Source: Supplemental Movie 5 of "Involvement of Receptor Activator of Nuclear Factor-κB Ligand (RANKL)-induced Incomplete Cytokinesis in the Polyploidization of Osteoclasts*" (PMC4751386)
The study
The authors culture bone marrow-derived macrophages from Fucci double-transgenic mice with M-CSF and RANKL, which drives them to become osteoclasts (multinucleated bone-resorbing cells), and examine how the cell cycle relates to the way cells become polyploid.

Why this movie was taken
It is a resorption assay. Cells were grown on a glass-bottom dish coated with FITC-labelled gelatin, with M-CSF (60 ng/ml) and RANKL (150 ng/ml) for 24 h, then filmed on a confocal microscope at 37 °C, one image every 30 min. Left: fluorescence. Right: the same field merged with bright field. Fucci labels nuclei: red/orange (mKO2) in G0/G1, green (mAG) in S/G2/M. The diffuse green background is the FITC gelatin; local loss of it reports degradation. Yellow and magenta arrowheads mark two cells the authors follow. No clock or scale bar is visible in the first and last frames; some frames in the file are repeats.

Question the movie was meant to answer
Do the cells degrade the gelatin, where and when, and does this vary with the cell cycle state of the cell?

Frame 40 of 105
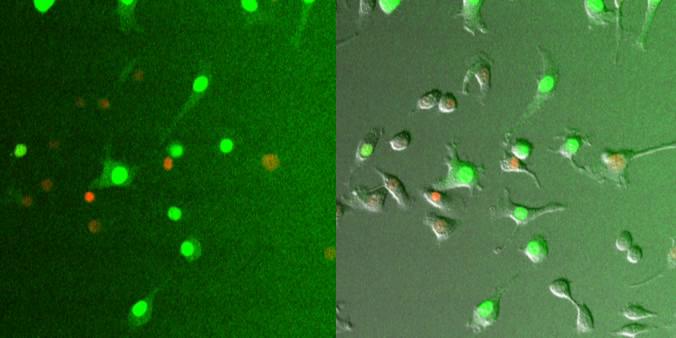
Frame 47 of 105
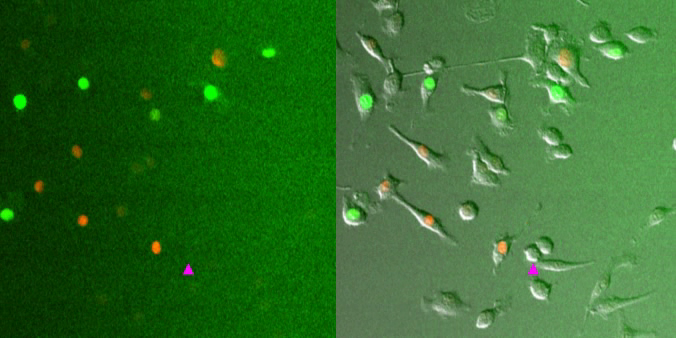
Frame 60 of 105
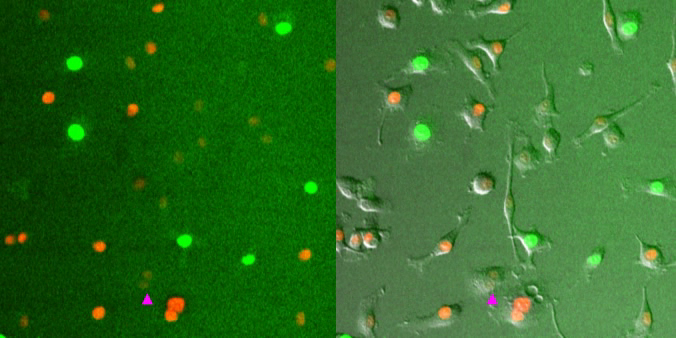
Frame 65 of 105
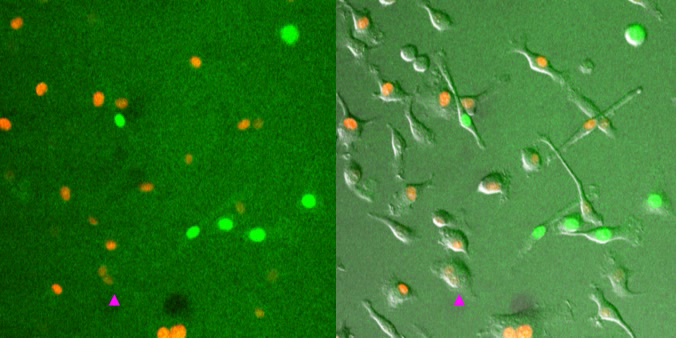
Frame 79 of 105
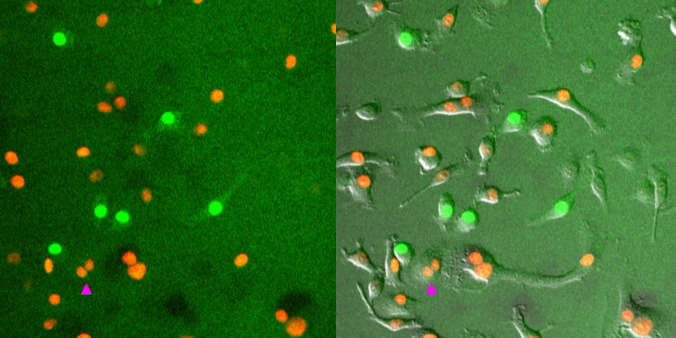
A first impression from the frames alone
An oversized G0/G1 nucleus is present in both of the strongest large resorbers, and in one precedes fusion. Frames: the founder is followed as one unusually large mKO2 nucleus (clear by 48-54) before a second nucleus joins at 57-60. A large nucleus is still evident among the nine at 105. The separate lower-right resorber also has one very large and one smaller nucleus. Inference: a nucleus with extra DNA, from endoreplication or failed mitosis, may mark cells predisposed to resorb and to recruit partners, so polyploidy within one nucleus might precede polyploidy by fusion. Tightly packed nuclei or flattening remain alternatives, and there are only two cells.

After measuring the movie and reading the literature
Oversized nucleus in a cell that later fused
One cell (1 of 1 that could be followed before fusion) had a single nucleus two to three times the usual area, then fused with neighbours into a large osteoclast; the paper already describes such cells, and the suggestion that they resorb gelatin better rests on two cells and is untested.

The tests that would decide this, DNA content and a fusion and resorption count for 2C against 4C mononucleated cells, cannot be made from this film. What follows is a sighting and an inference.

Seen. Osteoclasts gain DNA mainly by fusion, so a single oversized G1 nucleus before fusion is worth checking. It is there. A red nucleus enters at frame 39 and stays one body for 7 h, with 2.2 to 3.1 times the median area of other red nuclei. No lasting cleft appears before the red channel saturates. A second nucleus joins at about frame 59. In the final nine-nucleus cell the founder is 1.9 times, and a second large nucleus 1.6 times, the median of the other seven. That second one came from a partner with two unequal nuclei. The lower-right cell also has a large nucleus and a smaller one. In all, 3 of 3 resolved large nuclei end in two multinucleated cells, but only 1 was seen alone before fusion, and three left-edge objects stayed unresolved.

Gelatin loss is deepest beside these two cells: 0.33-0.51 of background against 0.54-0.73 in other patches. Several measurements go against a causal reading. The founder left no measurable clearing while it had one nucleus, although it moved fast. Signal at its later patch fell from 0.84 at frame 56 to 0.55 at frame 59, as the second nucleus arrived. A faint spot already lay under the partner, and faint patches elsewhere are as early. The yellow-arrow cell resorbs with one ordinary nucleus.

Inferred. The founder is probably a mononucleated 4C or 8C G1 cell in ordinary fusion (about 70%). Flattening, overlap and off-screen nuclear fusion remain; overlap can mimic one nucleus in a sibling movie. Whether nuclear ploidy promotes resorption or recruitment is untested; nucleus number or maturity explains the association at least as well.

Known. The source describes mononucleated polyploid cells that fuse, draws a large 4C nucleus joining a 2C one, and shows >2N nuclei in vivo. Its gelatin figure, 6E, scores Fucci colour only, and its Discussion leans towards lower resorption after atypical fusion. Two of four sibling movies hold large single-looking nuclei in stills, but none has gelatin.

The result is an unremarked example of a reported route. What is left as new is a two-cell association with deep gelatin loss. Sorting red mononucleated 2C and 4C cells onto FITC gelatin would test it.

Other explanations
1. Two overlapping nuclei (about 8%). For: other1 shows the trap. Against: no lasting cleft over 7 h of movement, and still one body when other nuclei spread apart.
2. Spreading or flattening with normal DNA (about 16%). For: nuclei enlarge through the film. Against: 1.6-1.9 times neighbours in the same cytoplasm.
3. Nuclear fusion off-screen (about 6%). The source cannot exclude nuclear fusion; no test here.

For the resorption association, which is a separate matter:
- Nucleus number or maturity. For: clear loss begins as the second nucleus arrives; the lower-right cell has two nuclei by f79. This is at least as good as nuclear ploidy. Against: the yellow-arrow cell resorbs with one nucleus.
- The partner, not the founder, started the patch. For: faint spot beneath it before contact. Not excluded.
- Chance: 2 cells.
- Optical shadow. Against: patches stay after cells move off.

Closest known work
PMC4751386 (source, opened) is the nearest. Same: mononucleated 4C cell fusing with 2C cells, mixed nuclei in one osteoclast. Left as new: only the side-by-side of an oversized G1 nucleus and deep gelatin loss, in 2 cells.
PMC6221100 (opened, keyword passages only): partner choice in 1808 fusions is not random; the keyword search returned nothing on ploidy or nuclear size.
Not opened, search openings only: PMC4048669 (partner heterogeneity), PMC7554939 (review), PMC8016882 (giant cells after DNA damage), PMC9899215 (each fusion raises resorption, which favours the nucleus-number rival).

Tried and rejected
MKO2 sum as a DNA proxy: red saturates and mKO2 is not a DNA stain. Merged pairs (f60, f63, f69, f84) not counted as large nuclei. First background script gave no output, replaced by; minima near 0.0 there are masking artefacts and were ignored. Exact ploidy from area: not attempted, because the ratios differ before and after fusion. My earlier wording that all shallower patches came from ordinary-nucleus cells was too wide; only two were matched by eye. A full patch-to-cell assignment and tracks of large nuclei in the siblings were not done; my tool calls are used up.

